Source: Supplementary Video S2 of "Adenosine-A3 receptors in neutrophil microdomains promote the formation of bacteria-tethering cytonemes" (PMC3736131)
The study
The authors image living neutrophils isolated from the blood of healthy human volunteers, and use a fluorescent ligand, an agonist and an antagonist of the A3-adenosine receptor to study where this receptor sits and what it does in neutrophil behaviour, including responses to bacteria.

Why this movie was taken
It is one of two example movies (S1 and S2) of neutrophils exposed to Escherichia coli; the text mentions no receptor drug for them. Green is Vybrant DiO, a general membrane stain, in the neutrophils; orange is SYTO 83, a nucleic acid stain, in the E. coli. The receptor is not labelled in the colours described. By the general methods, cells were on fibronectin-coated coverglass at 37 °C and imaged by confocal microscopy (63x oil objective), with slices every 0.5 µm rendered as maximum projections or 3D views. Single panel, 16 frames. Frame interval, total time, scale and when the bacteria were added relative to the first frame are not given.

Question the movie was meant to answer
How do the shape and behaviour of human neutrophils change, if at all, when bacteria are present, and how do cells and bacteria interact?

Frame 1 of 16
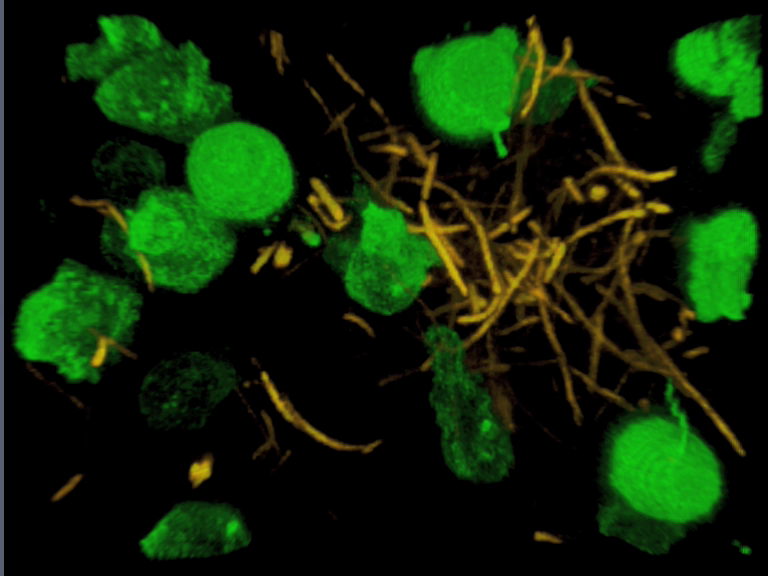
Human neutrophils, blood phagocytes that crawl by pushing out actin-rich fronts and contracting their rears with myosin, share a fibronectin surface here with E. coli. Neutrophils normally sense bacterial formyl peptides and other products through surface receptors, polarise, migrate, and engulf what they can bind. They also release ATP, which is broken down to adenosine that acts back on receptors such as A3 to tune movement. The receptor is unlabelled here, so the movie tests only how cells behave around bacteria.

The neutrophils are in mixed states. Some are smooth and round, probably unpolarised or weakly attached, while others are ruffled or lobed, and one beside the central bacterial mass is elongated, as a crawling cell would be. Two round cells carry thin DiO-positive processes, one short and one long and kinked, which could be exploratory extensions, membrane tethers or retraction fibres; later frames may tell. DiO brightness differs between cells, so dye uptake probably varies.

Many E. coli are filaments as long as a neutrophil is wide, suggesting growth without division or end-to-end chains, and they form a tangle too large for one phagocyte to engulf easily. Several bacteria overlie neutrophils, but this view cannot separate contact from uptake.

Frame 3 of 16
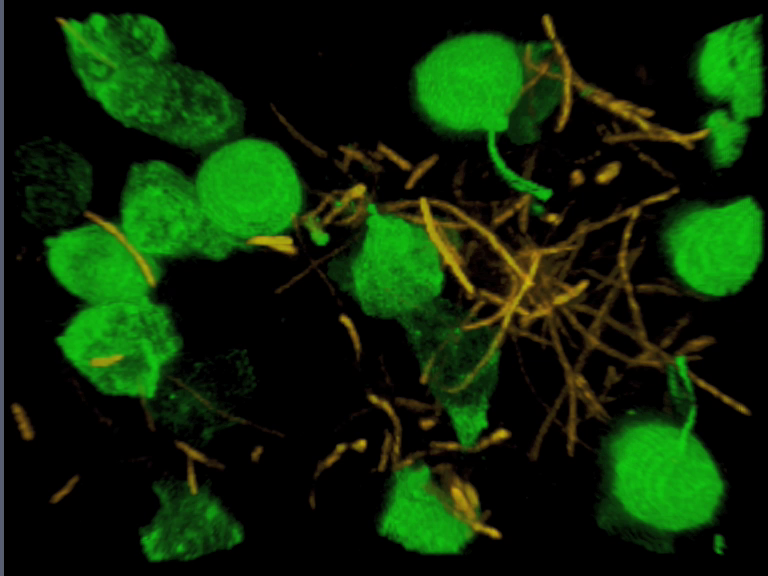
The round neutrophil above the bacterial mass is pushing out its thin process, which lengthens step by step from a stub to nearly a cell diameter and ends among the nearest E. coli. The cell body stays put, so my earlier idea of a retraction fibre, left behind as a cell moves away, looks unlikely. A tether pulled taut should be straight, and this one curves, which favours active outgrowth. What drives it is not shown. Other studies describe long tubular neutrophil extensions, called cytonemes, and disagree on whether actin polymerisation or delivery of secretory membrane pushes them out (PMC7014225). The lower round cell's process persists, straightens, then looks looped or doubled near a bacterial filament; capture is not shown.

Other neutrophils crawl instead: overlapping cells separate into a chain, and another enters at the lower edge and meets a bacterial clump. One ruffled neutrophil moves with a short rod that turns but stays within its outline, suggesting the rod is bound or engulfed. The cells thus appear to use two modes, whole-body crawling and reaching from a fixed body.

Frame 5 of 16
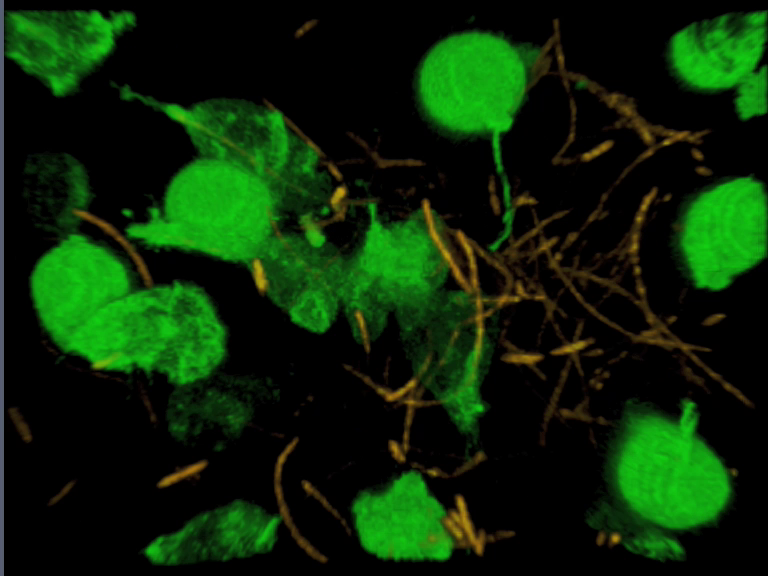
Neutrophils on the side facing the bacterial mass are now polarised and crawling toward it. The upper cell stretches past a round neighbour and moves on with a broad, thin front and a narrow tail drawn out behind, while a second slides along or beneath the same round cell, its front among the rods and its tail pointing away. This fits actin-driven protrusion with a rear still partly stuck to fibronectin. Bacterial chemoattractants probably guide them, though two cells cannot prove chemotaxis.

The upper round neutrophil keeps extending its process, now about a cell diameter long, and its tip reaches the filament tangle. The lower one's process straightens, then shortens to a stub, so these extensions seem reversible, unless it has tilted toward the viewer.

The ruffled cell pushes its front toward the group while its short rod stays nearly still under its rear margin. The rod's signal now blends with DiO instead of standing out above it, so it may be held or becoming covered, or simply lie under a rear that has not yet moved. A curved filament over the adjacent cell stays behind as that cell rounds up, so overlap there did not mean capture.

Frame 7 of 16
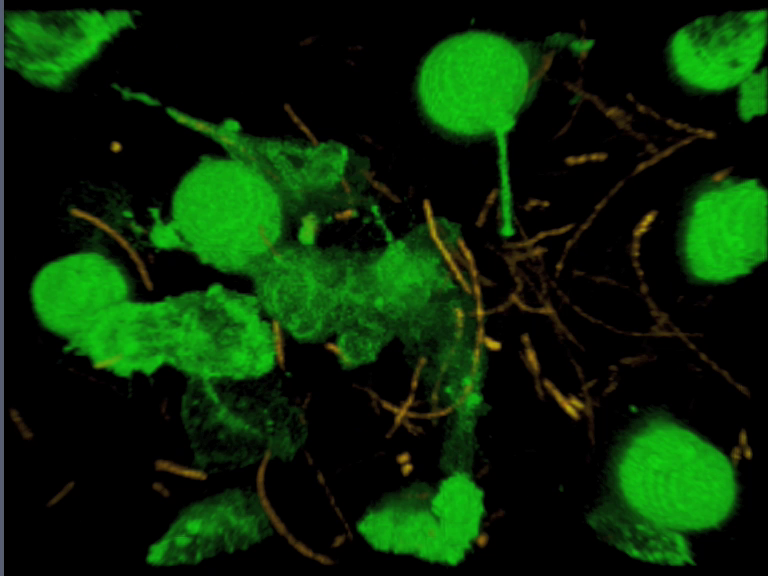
The neutrophil at the lower edge is now probably engulfing some of the bacteria it met. Its margin first forms a notch around the clump of rods, then a thick lobe rises there and most of the rods disappear from view. One stays exposed at its flank, and a faint SYTO 83 spot remains inside its outline. This fits a phagocytic cup, in which receptor binding drives actin-rich membrane around the target, though dense DiO membrane could hide rods beneath it and free rods can drift away. A dim sheet from the central group also reaches down to this lobe, so the cells now touch or overlap.

Other neutrophils keep gathering at the near side of the filament tangle. The ruffled cell stretches toward the group with its rod still at its rear margin, the dim, thinly spread cell below it reaches a curved filament, and the second crawler's tail shortens to a knob with small membrane pieces behind it, as when rear adhesions release. Signals from bacteria or neighbours could draw them in; neither is shown.

The upper round neutrophil's process swings into a hook, then straightens, ending in a small knob beside the filaments. It is flexible, and the straightening might mean its tip has attached, but no bacterium is pulled in. The lower one's process stays gone, which favours withdrawal.

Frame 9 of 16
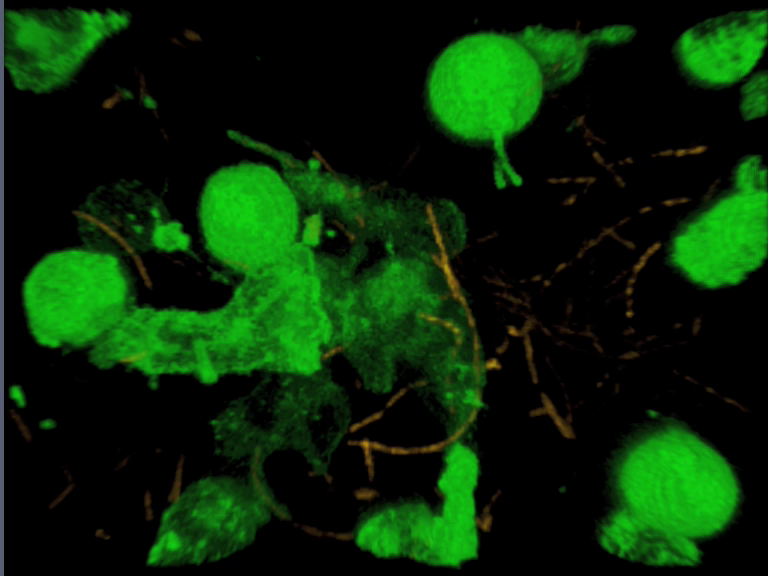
The upper round neutrophil is withdrawing its long process, which shortens to under half a cell diameter without bringing back a visible bacterium. This weakens my suggestion that the tip had attached. Its end then appears forked into two blunt tips, which could be real branching, or one tip swinging while the slices were taken; tilt in depth could also exaggerate the shortening.

The crawling neutrophils keep converging. The upper crawler spreads a thin front as far as the long filament while its tail shortens, as expected when actin drives the front and myosin contraction frees the rear. The second crawler's tail knob pinches away from the cells and stays behind as a spiky, DiO-rich fragment, so here the stuck rear is shed rather than drawn in. The ruffled cell widens its front against the group, meeting the round cell. Its rod shifts forward with its rear while a nearby filament stays put, so the rod is probably attached or inside.

The lower-edge neutrophil briefly reopens a notch, then sends an arm toward the group, along the line of the thin sheet that had reached it. The rods it covered do not clearly reappear, but uptake remains unproven. At the tangle's far side, another rounded cell now bears a lobe, possibly starting to polarise.

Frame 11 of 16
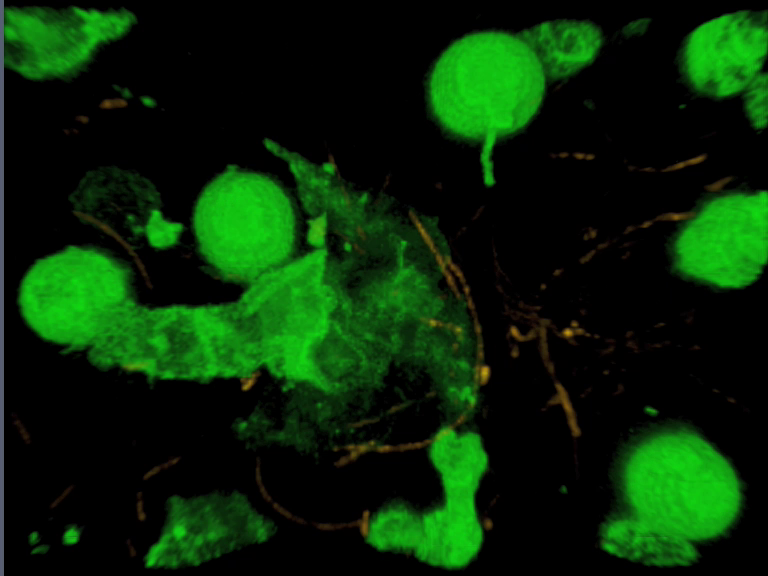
The neutrophils now line the near side of the long filament together, which fits a target too big for one cell to swallow. The dim, thinly spread cell slides off the curved filament, joins the group and advances a thin sheet across a neighbouring filament. The upper crawler draws in more of its tail while its front stays along the long filament, as if bacterial contact had turned crawling into spreading. The lower-edge cell's arm reaches the filament's other end and swells into a notched tip, possibly an early phagocytic cup, but the filament stays visible outside. The ruffled cell folds its front into sharp ridges against its neighbours, as actin-rich ruffles do.

The upper round neutrophil's process briefly shows three tips, then one, while shortening only a little. Its withdrawal has slowed, and tips that come and go this quickly fit one swinging end as well as real branching. The cell behind it rounds up, leaving a faint membrane remnant where its tail was. The far-side cell has lost its lobe, so my suggestion that it was polarising looks wrong.

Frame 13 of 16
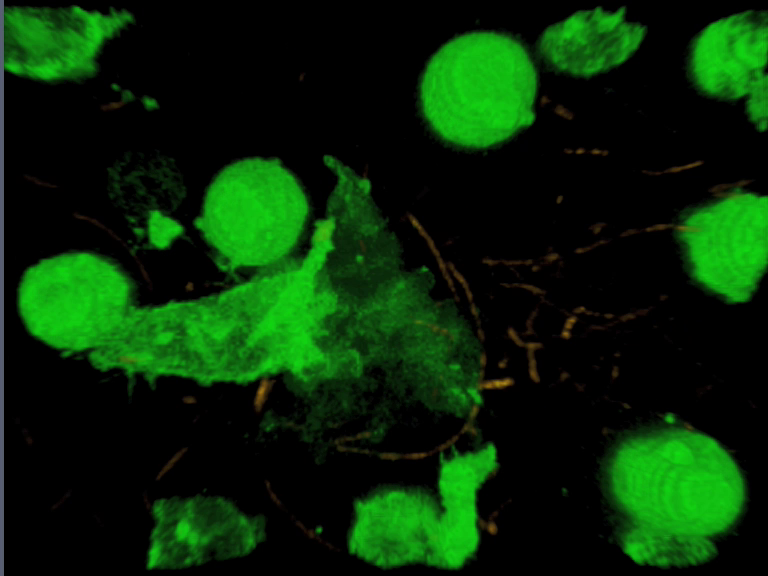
The upper round neutrophil finishes withdrawing its process, which shrinks to a stub and then to a small knob on its flank, with no visible bacterium brought back. Its full cycle was therefore extension, bending and retraction, consistent with probing but not with capture. Its neighbour slides out from behind it with a jagged, ruffled margin, as a cell starting to crawl would.

The group's hold on the long filament loosens. The upper crawler's tail keeps moving in, but its thin sheet also pulls back from the filament's upper part, leaving a gap, while contact remains lower down. The lower-edge cell's arm loses its notch, then flares into an angled tip with fine spikes just short of the filament, so my suggestion of an early phagocytic cup looks wrong. Contact has not become stable engulfment. Filament length may be one reason, since phagocytes generally need to reach a filament's pole to take it in (PMC11410268).

The ruffled cell stays pressed against the group, and its ridge grows up to a small body carrying both DiO and SYTO 83 that has sat beside the round cell since the start, perhaps cell debris with bacteria or nucleic acid. Short spikes along its lower margin are possibly retraction fibres. The far-side cell briefly pushes out another lobe, this time toward the lower round cell, then partly draws it in.

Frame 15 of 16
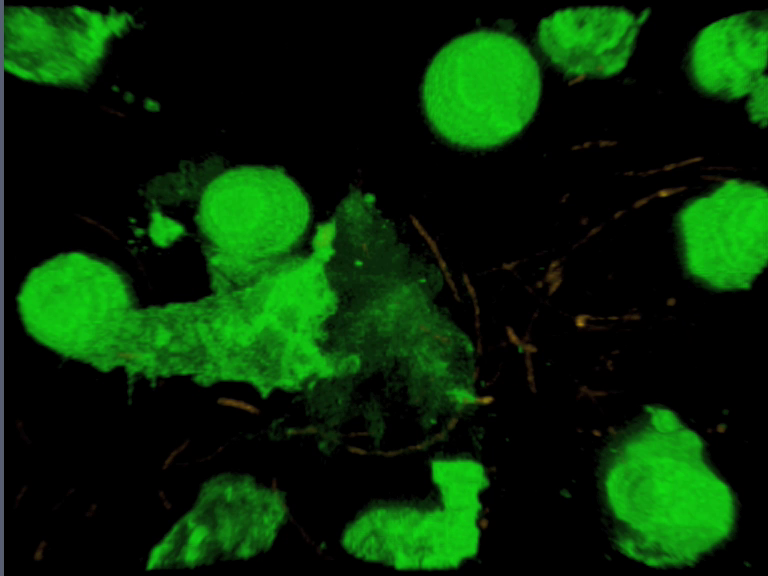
The lower round neutrophil, smooth since it withdrew its own process, now swells into rounded lobes on the flank facing the bacteria, near where that process once stood. Such smooth, pinched-off bulges resemble blebs, in which pressure lifts membrane from a weakened cortex, though early spreading is also possible.

The group's most suggestive bacterial contact involves a short rod rather than the long filament. A dense DiO-positive patch meets it end-on; the rod shifts slightly toward the cell and only about half its former length stays exposed. This could be early phagocytosis, but the patch has hardly moved since the group formed. It began as the bright, pointed end of the dim elongated cell, so it looks more like a stuck former rear than an advancing cup. The long filament itself now looks interrupted, broken, partly hidden or simply too faint to follow.

The upper crawler's tail is nearly gone. The ruffled cell's sharp ridges broaden, and a pleated sheet fills the gap to the round cell behind, whichever of the two is spreading. The faint patch beside that round cell, a dim or thinly spread cell present since the start, shifts until it touches it.

The lower-edge cell's arm shortens and blunts. Its neighbour stretches toward the group with its rear held, and the upper round cell absorbs its last knob.

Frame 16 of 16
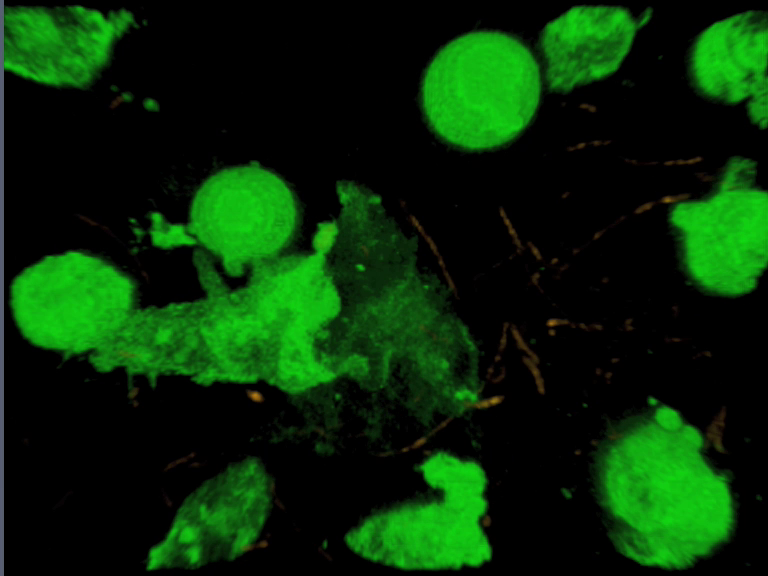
The neutrophils end the movie still remodelling around bacteria that remain largely outside them. The rod I thought might be being captured now lies exposed and in line with the long curved filament, still touching the stationary dense patch, so early phagocytosis looks less likely than edge contact.

The pleated sheet between the round cell and the ruffled cell opens, leaving a strand and a small knob, as when membrane retracts from a partial attachment. On its other side the round cell now bridges to the spiky fragment shed earlier by the second crawler, so it may be rejoining or merely overlapping. The ruffled cell flattens the lower spike nearest the group but keeps two at its rear. The narrow-necked knob at its upper tip is the body labelled by both dyes since the first frame, so it is not newly captured. Its own rod still shows faintly inside its rear and remains a better candidate for uptake.

The cell beyond the tangle again pushes out blunt lobes, one toward the bacteria, as it has done on and off, and the lower round cell keeps its blebs. The lower-edge cell's arm curls away from the filament. The upper round cell stays smooth, suggesting its process was a temporary, reversible extension. The movie supports contact and probing better than completed uptake.

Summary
Neutrophils crawl by pushing out actin-rich fronts and contracting their rears, and they engulf targets that their receptors can bind. Here they met E. coli that were mostly in long filaments.

At frame 1 round, ruffled and elongated neutrophils lay around a bacterial tangle. By frame 5 several had polarised toward its near side, while the upper round cell stayed put and extended a thin, curved process to the filaments, about one cell diameter long at frames 4–7. The process looked forked at frames 9–10, was reduced to a knob by frame 13 and had been absorbed by frame 16. The lower round cell withdrew its own process by frame 6, then formed bleb-like lobes from frame 14.

The crawling cells gathered and flattened into a thin, overlapping group along a long filament by frames 9–11, one shedding a piece of its tail on the way (frame 8), then partly withdrew from the filament by frame 13. The lower-edge cell covered a rod clump around frame 7 and sent an arm toward the filament, which later blunted and curled away. At frame 16 cells were still changing shape, and most visible bacteria lay outside them. Actin, myosin and receptors are inferred, since none was labelled.

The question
The movie answers the question partly. Near bacteria, many neutrophils polarise, crawl, ruffle, spread and gather (frames 5–11), and two round cells extend and withdraw thin processes (frames 1–13). Some round cells hardly change, so the response is mixed. Contact is often temporary: a curved filament is left behind, and spread cells withdraw from the long filament (frame 13). The best candidates for uptake are the short rod that stays with the ruffled cell's rear through all 16 frames and the rod clump covered at frame 7. The later rod contact (frames 15–16) looks more like edge contact. Projections cannot prove engulfment. With no bacteria-free cells or pre-exposure period, the movie cannot show that bacteria caused these changes, and it does not test the A3 receptor.

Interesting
First, the upper round neutrophil's process extends, bends and retracts without bringing back a visible bacterium (frames 1–13). In the companion movie S1 a similar process touches a bacterium with its tip, and as it shortens a bacterium ends up against the cell, so such processes may tether bacteria. Published neutrophil cytonemes are 150–250 nm wide and can be much longer (PMC7014225). This one looks about a twelfth of a cell diameter wide, so it may be thicker or a bundle, or blur may widen it. I am confident of the cycle, unsure of its purpose and of whether the fork is real. Faster imaging, live actin and membrane-traffic reporters, A3 agonist and antagonist, and bacteria-free controls could test this.

Second, several neutrophils spread together on a long filament (frames 9–13). This could be frustrated phagocytosis, cooperative attack or merely crowding on fibronectin; my confidence is moderate to low. Phagocytes generally need to reach a filament's pole to engulf it (PMC11410268). Comparing short and filamentous E. coli, with each neutrophil separately labelled and an outside-only bacterial stain, would separate these.

Third, the area showing SYTO 83 falls about tenfold from frame 1 to frame 16 while DiO area rises, and beading is already clear by frames 5–7. Rods away from cells and the rod in the ruffled cell both fade, so photobleaching or dye loss explains this more simply than killing, with drift and depth adding to it. Beading could reflect separate nucleoids or DNA damage. The fading also means that bacteria missing late in the movie need not have been cleared. Neutrophil-free imaging at the same exposure, a genetically encoded bacterial marker, viability dyes and colony counts would help.

